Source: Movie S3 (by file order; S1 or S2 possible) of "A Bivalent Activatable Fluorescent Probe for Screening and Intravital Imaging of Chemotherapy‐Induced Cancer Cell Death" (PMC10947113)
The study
The authors make a red peptide probe designed to become fluorescent on binding phosphatidylserine exposed on apoptotic cells. They test it in cultured cells and in living MMTV-PyMT mice, which develop mammary tumours. In the mouse experiments, the probe is injected into the tail vein 72 h after cisplatin (10 mg/kg), or in untreated controls, and the mammary gland is exposed by skin flap surgery.

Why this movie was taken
It is part of the live tumour imaging. Movie S3 is spinning disk imaging of EGFP-positive macrophages (cfms-EGFP) and probe-stained cells; S1 and S2 are two-photon time-lapses of ACTB-ECFP tumours with second-harmonic signal and probe. Red should be the probe; what green and blue show here is not stated, and yellow may be channel overlap. Whether this mouse received cisplatin is unsure. One panel, 32 frames, printed clock 0 to 200 min (about 6.5 min per frame if evenly spaced). The scale bar length is not given.

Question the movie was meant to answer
Where, if anywhere, is probe signal seen in the living tumour, and how do the signals and cells behave over time?

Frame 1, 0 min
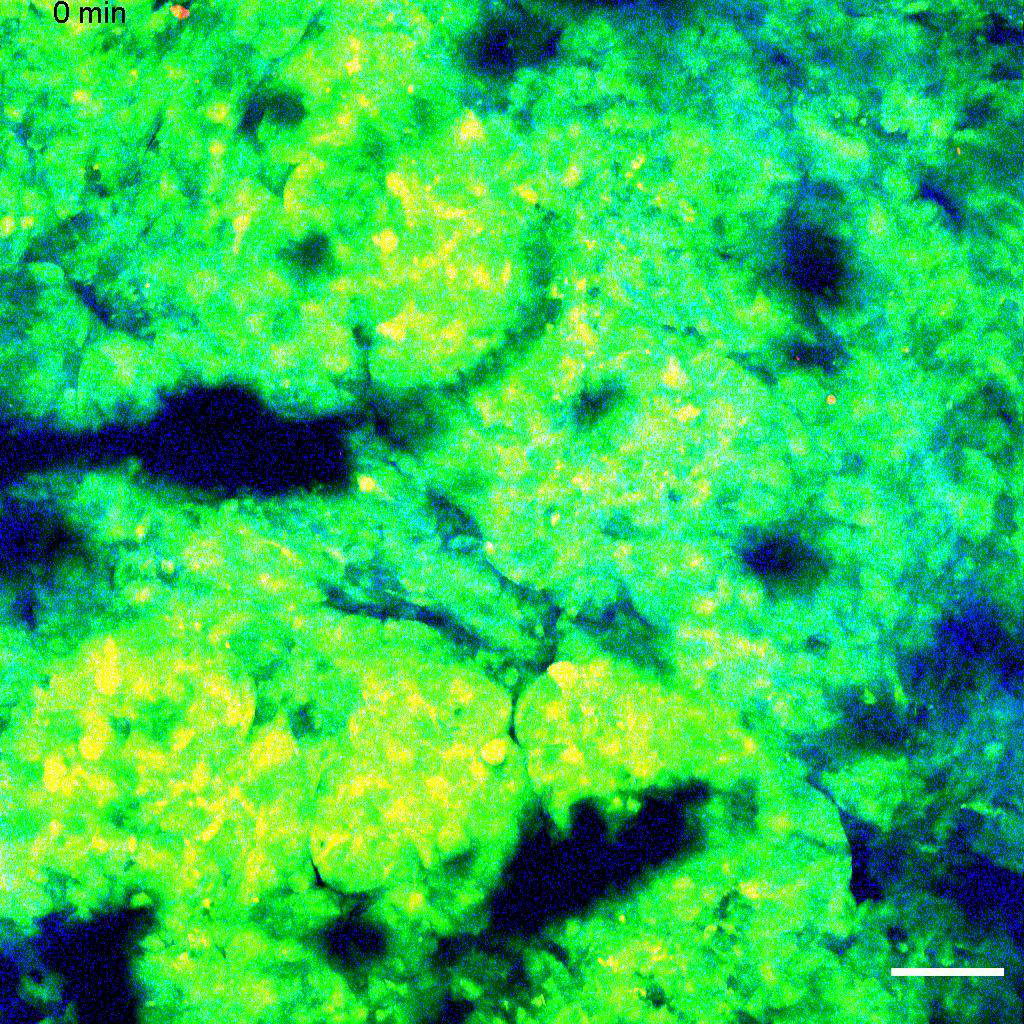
This is a living MMTV-PyMT mammary tumour, in which polyoma middle T drives mammary epithelium to pile up into packed lobules separated by thin stroma carrying vessels and immune cells. Healthy cells use ATP-driven flippases to hold phosphatidylserine on the inner membrane leaflet. In apoptosis, caspases inactivate flippases and switch on scramblases, so the lipid reaches the surface, where macrophages recognise it and the probe should bind; a related peptide, Apo-15, barely stained dying cells that lacked the scramblase Xkr8 (PMC7423924). Cisplatin, if this mouse received it, would promote such deaths by crosslinking DNA.

At the start the tumour is densely cellular, and nearly every cell carries the widespread signal, as expected of ubiquitous ACTB-ECFP. Long bundles of fibres cross over and between the lobules in a separate signal, the pattern of collagen second harmonic. This is therefore one of the two-photon tumour movies, and macrophages carry no label of their own. The section lies close to a collagen layer. The larger empty spaces could be stromal gaps, vessels or necrotic cavities.

Apparent probe overlap is uneven: it is strongest in the lower lobules, as rounded, cell-sized bodies and irregular patches, including two round bodies beside the cleft between neighbouring lobules. These may be dying cells. However, the probe channel rises steeply only in cells whose ECFP is near the top of the display range, so bleed-through could look the same. Almost nothing shows probe without overlap.

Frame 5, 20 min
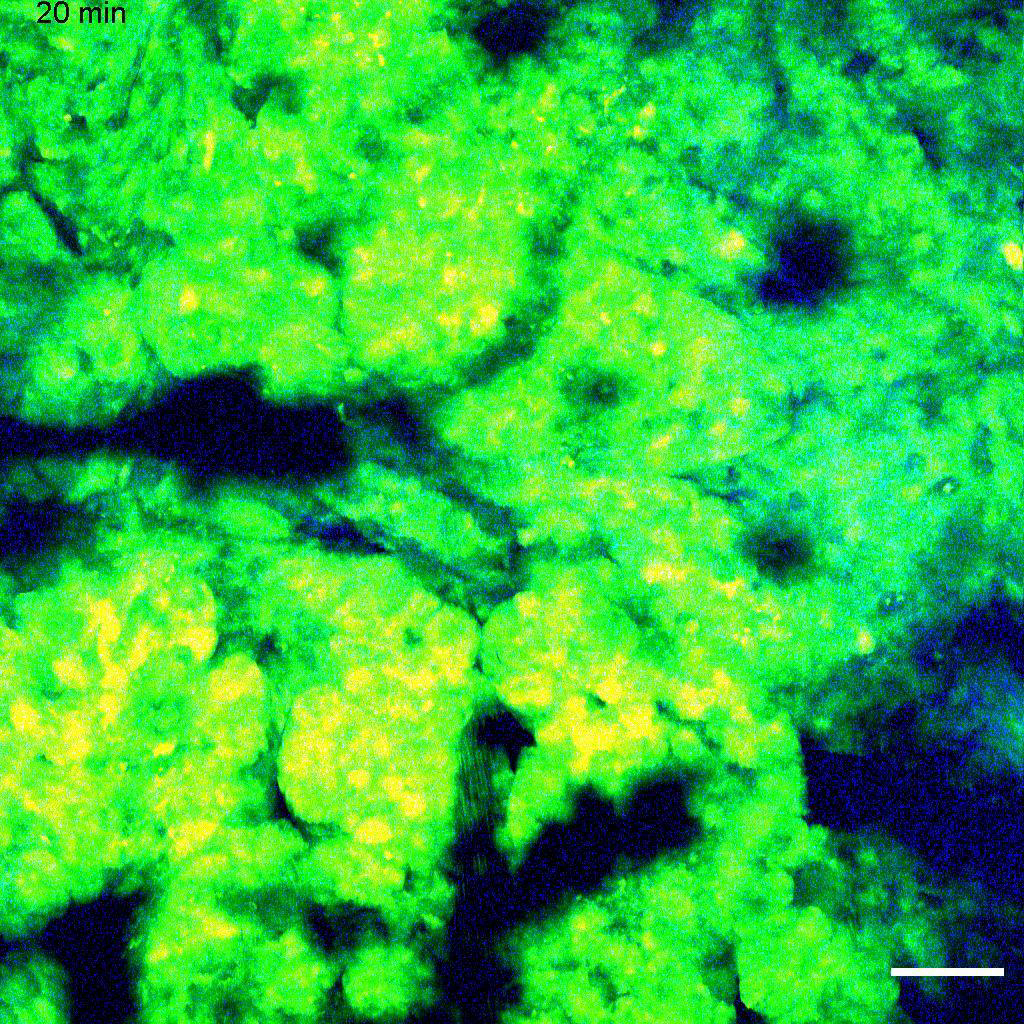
The tumour lobules keep their packed architecture while the imaged section leaves the collagen layer. The second-harmonic bundles that crossed most of the field at 0 min withdraw step by step, until by 20 min they remain mainly over the tumour's far side. Upper and lower lobules shift together by about two cell widths, so the lobules are not closing on each other. The edges of the large cavity and a round dark spot on the far side lag well behind. The empty space below extends up between two neighbouring lobules and exposes fine parallel strands, which makes an interlobular stromal space likelier than a lumen there. The strands carry the ECFP-channel signal but no visible second harmonic, so they are not clearly collagen; elongated stromal cells or elastic fibres are possible. Cells cannot rebuild lobules this fast, so a drift of the gland through the imaging plane is the likelier cause.

The probe-overlap bodies change one by one. One of the two beside the cleft is gone by 5 min; the other persists to 15 min, then is less distinct. A new one at the base of a lobule is present from 5 min onward, staying compact. No fragmentation or engulfment is visible. Mean overlap in the lower lobules rises only about 5%, which the depth change could explain as readily as new phosphatidylserine exposure.

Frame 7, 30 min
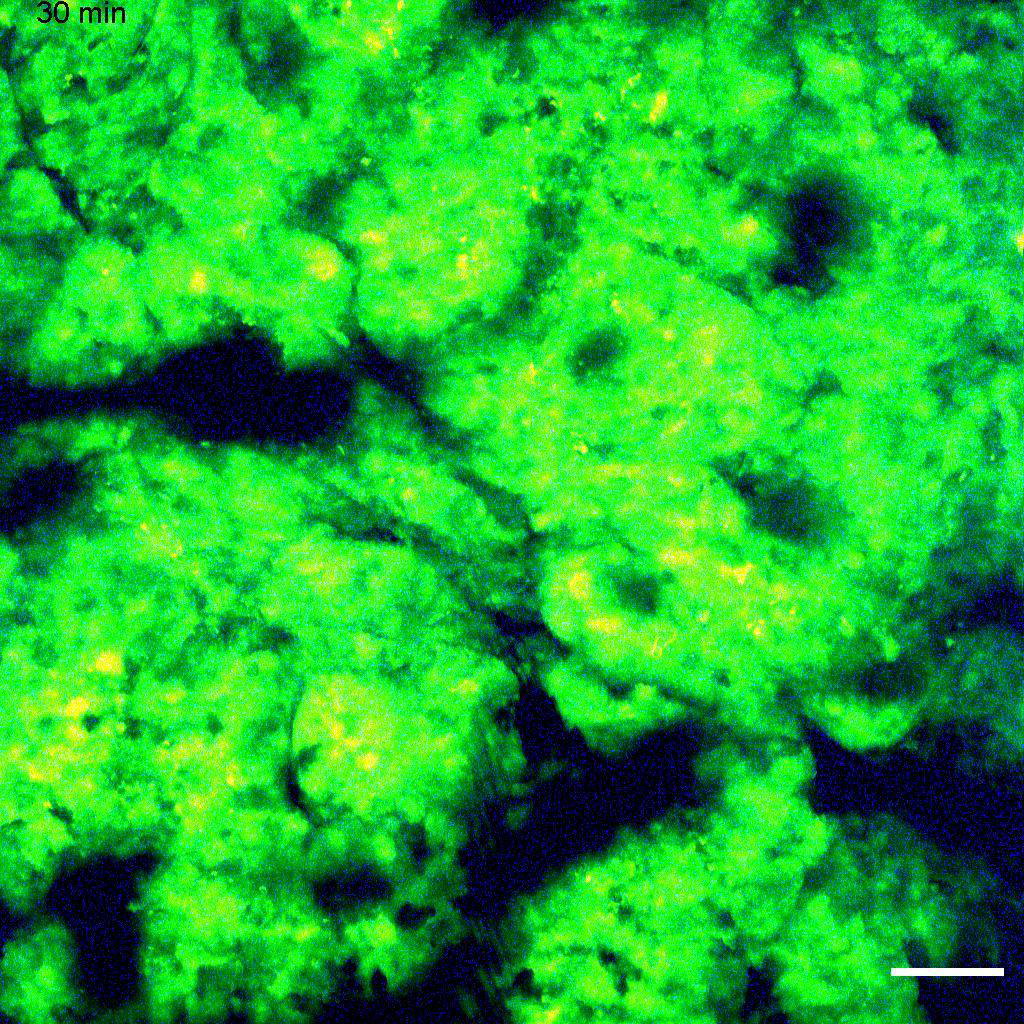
The tumour's lobules are most likely being viewed at a different depth, because many unrelated cells change together in one step. Little differs at 25 min, but by 30 min probe signal averaged over the tissue has dropped by more than a third, and the remaining collagen second harmonic on the tumour's far side has nearly gone. Dying cells could not plausibly all clear exposed phosphatidylserine within 5 min, and collagen bundles do not dissolve that fast, so the section has probably moved away from the collagen layer.

The new plane shows how the stroma is arranged. The two lower lobules that touched are now separated by a fibrous-looking cleft running from the stroma above into the empty space below, which strengthens the interlobular reading. The right-hand lobule now surrounds a dark core with soft edges, faintly visible at 25 min. It could be an acinar lumen, a vessel, or the shadow of something absorbing that lies above.

One compact overlap body above the large cavity persists, while a neighbouring one becomes prominent. Persistence through the shift suggests a real object, not necessarily an apoptotic cell.

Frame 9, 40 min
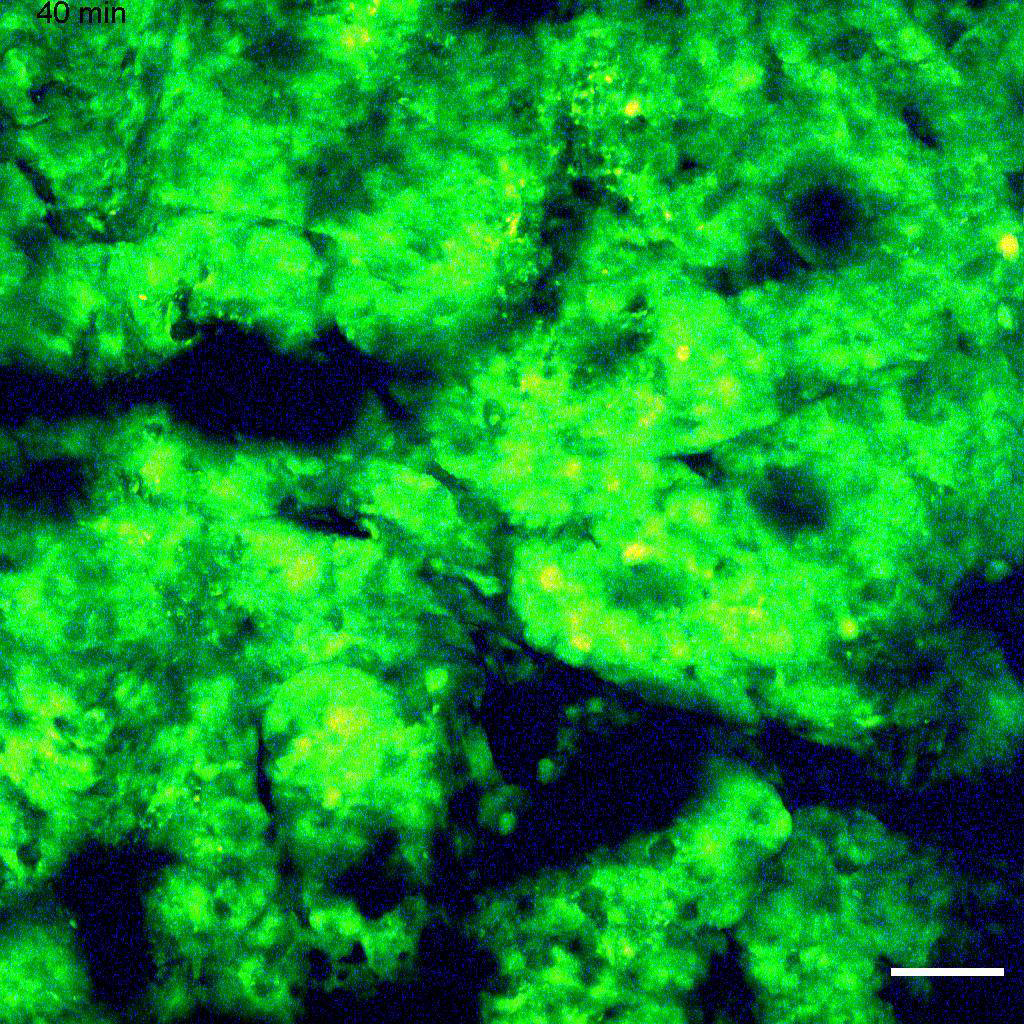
The tumour is still drifting through the imaging plane, and the new section shows loose cells in the interlobular space. The tongue of cells beneath the lobule with the dark core has largely dropped out by 35 min; by 40 min small, separate cells and cell clusters lie in and along the gap. They could be stromal or immune cells, or loosely attached tumour cells. They show little probe overlap, so their rounded shape alone does not mark them as dying. Most lobules jump sideways together by about one cell width between 35 and 40 min, which argues against migration or detachment.

The two overlap bodies above the large cavity fade by 35 min and are not recognisable at 40 min, which the depth change explains as well as clearance. In the lobule with the dark core, compact bodies persist and travel with the lobule, so they are probably held within the epithelium, as dying cells or as bright cells with bleed-through. The core itself does not make that jump: the epithelium slides past it. A lumen should travel with its own cells, so a shadow from an absorbing structure above, or a vessel crossing the plane, is likelier.

Fine puncta line the opening cleft between the upper lobules, possibly vesicles or debris; none is seen being engulfed.

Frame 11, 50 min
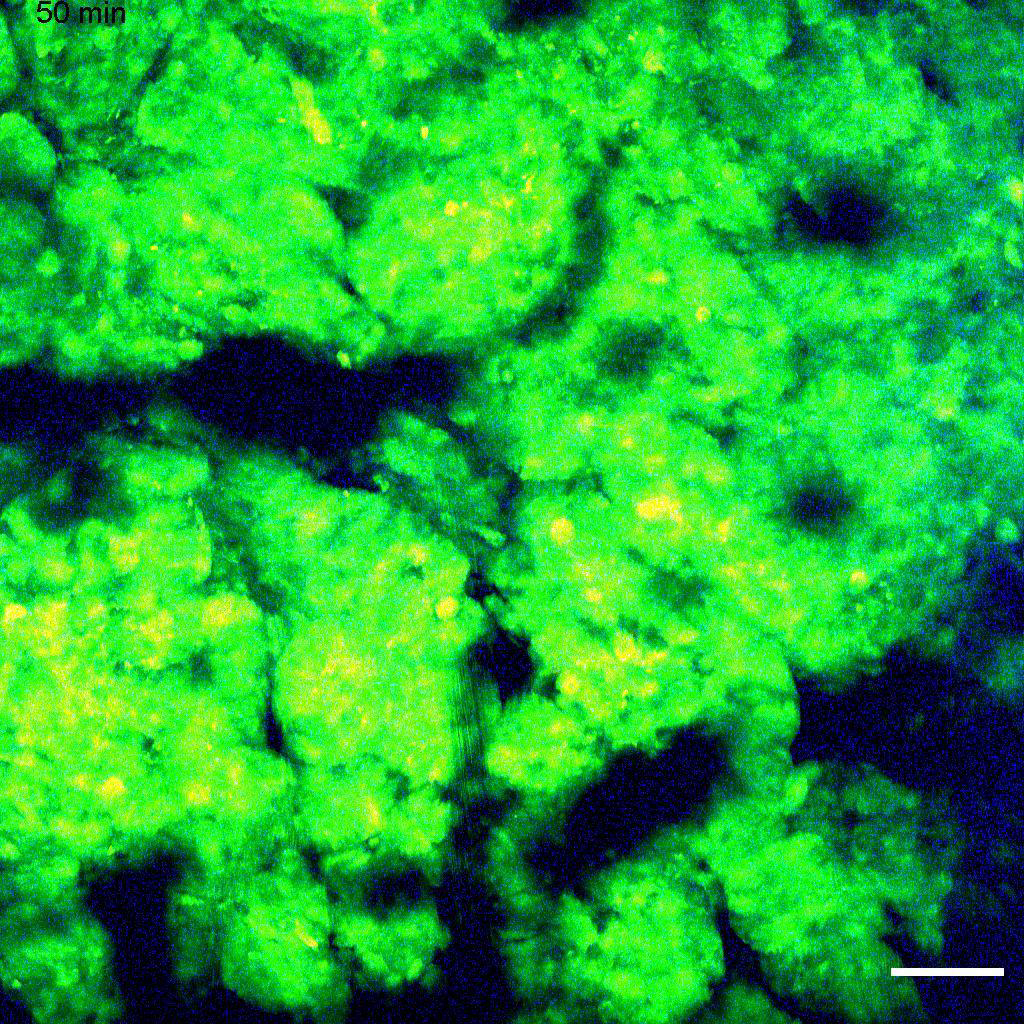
The tumour holds its arrangement until 45 min, then a different section comes into view by 50 min. Lobules separated by open space at 45 min are now joined by a bridge of cells around a dark pocket, and parallel strands reappear beside one lobule. The strands again carry the ECFP-channel signal without second harmonic, so they could be elongated stromal cells or elastic fibres, or collagen lying unfavourably for detection. The tumour is therefore probably a branching three-dimensional mass, its lobules connected at some depths and apart at others; cells could not build this bridge in 5 min.

Broad probe overlap returns at the same step in the lower lobules, with mean probe signal across the tissue doubling, and collagen second harmonic begins to return on the far side. This reversal strengthens the view that the earlier fading was a depth effect, not loss of exposed phosphatidylserine.

The loose cells barely moved from 40 to 45 min. One rounded cell holds or overlies a smaller bright body, which could be its nucleus, a neighbour or engulfed material, but no uptake is seen and probe overlap is weak. A compact body beside the dark core persists throughout; the one above it is indistinct at 45 min, and a bright patch is there at 50 min.

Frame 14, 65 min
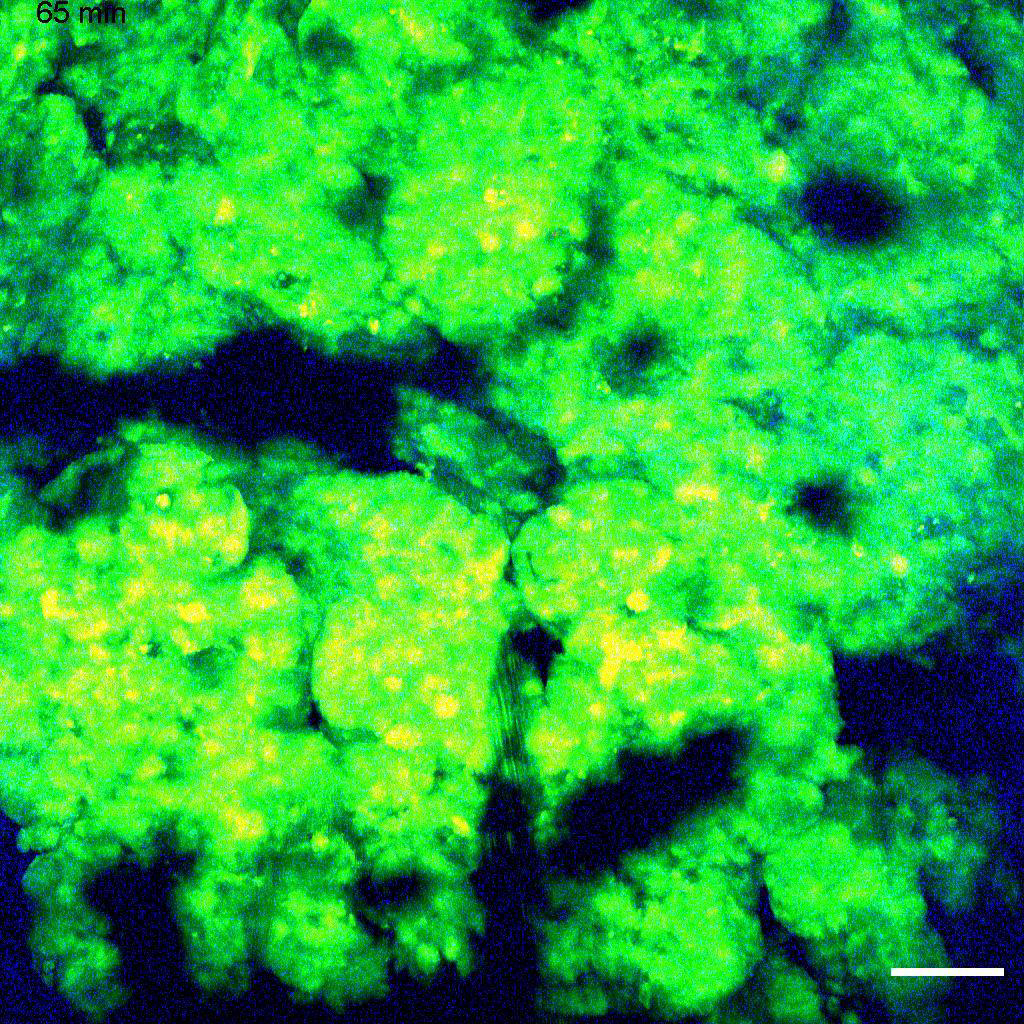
The tumour shifts once more by 55 min, then holds nearly the same section through 65 min, so what individual cells do can be judged more fairly. In this section the two lobules flanking the fibrous-looking cleft nearly touch at its upper end. The parallel strands persist below, as expected for a stromal band between lobules. The dark core is now only a faint dimple, filled by cells in this section, so it is not a fixed part of that lobule's epithelium.

Probe overlap strengthens in the lower lobules, mostly at the 55 min step, as collagen second harmonic also recovers on the far side, so depth again probably accounts for much of it. From 55 to 65 min, the round body beside the core and the irregular patch beneath it stay in place without blebbing, fragmenting or visible uptake. If these are dying cells, they are probably past active blebbing or not yet cleared; bright living cells with bleed-through remain possible. Lobules across the oblique dark pocket show little overlap, but their ECFP is also weaker, with about half as much of it at the top of the display range as in the lower lobules. Overlap is therefore regional, and part of that pattern follows how bright the cells are.

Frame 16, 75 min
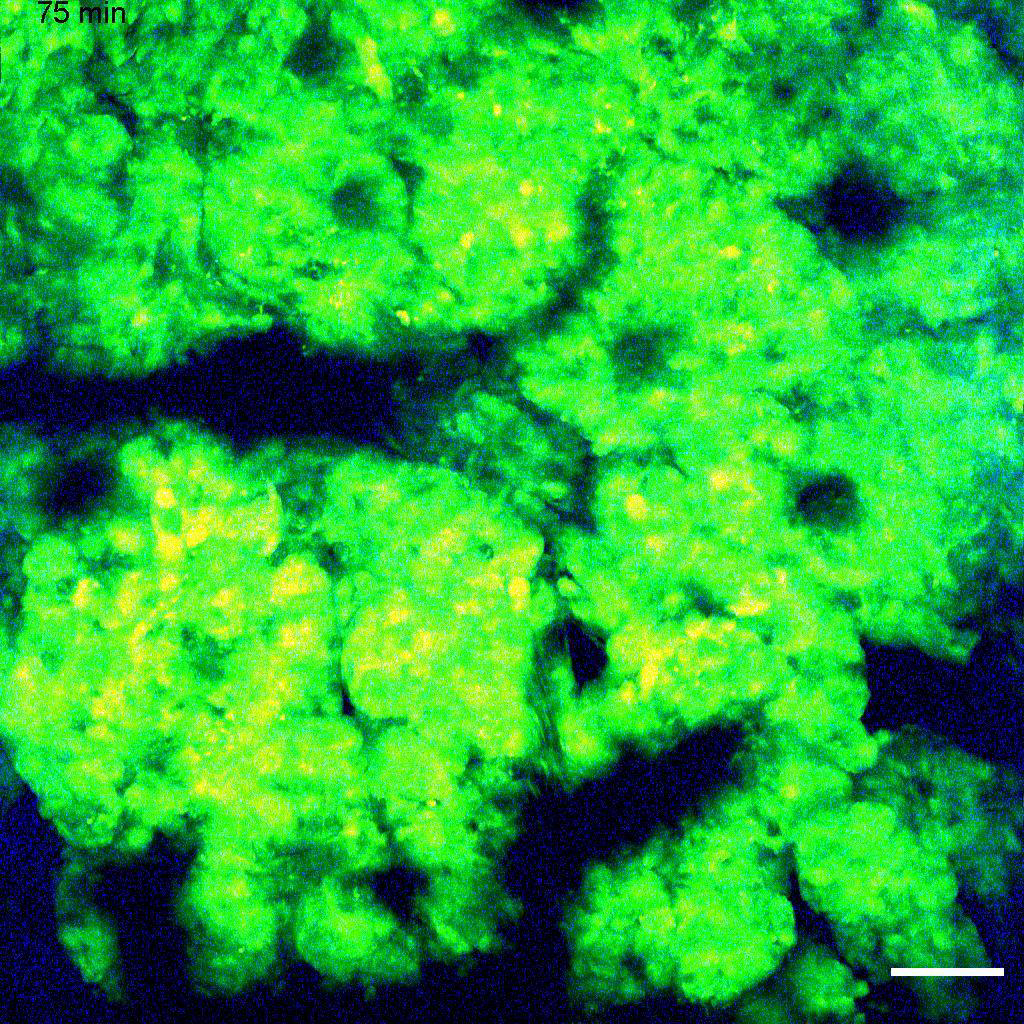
The tumour is again crossing into a different section, in two steps. By 70 min the two lobules that nearly touched are separated by a stromal cleft and probe overlap dims. By 75 min lobules above and below the large cavity have slid sideways together by about one cell width, carrying the parallel strands with them, and overlap has returned in patches. This rise and fall again fits depth better than rapid changes in exposed phosphatidylserine.

One upper lobule is now outlined by a thin curved cleft around a soft-edged dark centre. This looks like an acinus with a lumen, but the dark centre has stayed at its place since 65 min while the surrounding cells slid past. A shadow cast by an absorbing structure above, or a vessel crossing the plane, is likelier; the cleft itself is probably a real lobule boundary.

The round overlap body beside the lower dark core is not recognisable at 70 min, with no blebbing or uptake seen, so its loss is not evidence of clearance. Another body, at the cleft edge, is present at 70 min and travels with its lobule to 75 min, so it is probably anchored there. Angular, elongated overlap shapes now appear in the left lobule; these could be stromal cells or macrophages with bleed-through or engulfed probe, as well as dying cells.

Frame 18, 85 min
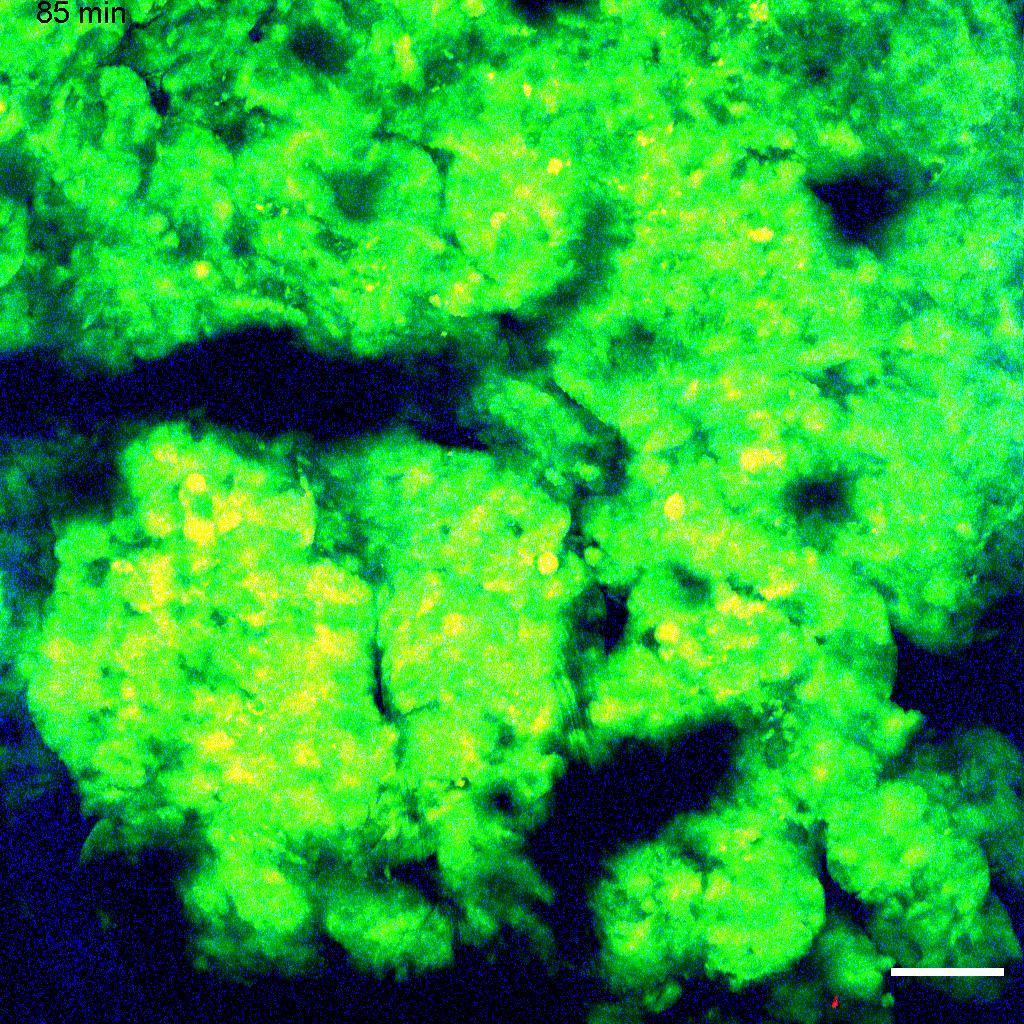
The whole field of tumour keeps sliding toward its far side, by about one cell width from 75 to 85 min, and its cells keep their neighbours. Several soft-edged dark spots do not follow: those on the far side, the dark centre of the upper acinus-like lobule and the core in the right lobule all lag while cells slide past them. They therefore do not behave as lumens of these lobules, and shadows or vessels crossing the plane fit better. The sharp-edged pocket beside the strands does travel with the tissue, as a real stromal gap would. The upper lobule's curved cleft persists along one flank but no longer encloses it.

Probe overlap stays regional. In the left lobule, the angular patches and a ring around a darker centre hold their arrangement from 75 to 85 min, which makes actively crawling macrophages less likely there. A compact body at the cleft edge is round by 85 min, but its less distinct outline at 80 min prevents calling this cell rounding.

By 80 min a tiny spot with probe signal and no overlap appears beside the lowermost cells and persists to 85 min. It escapes the bleed-through explanation and could be apoptotic debris, but a probe aggregate or autofluorescence is equally possible.

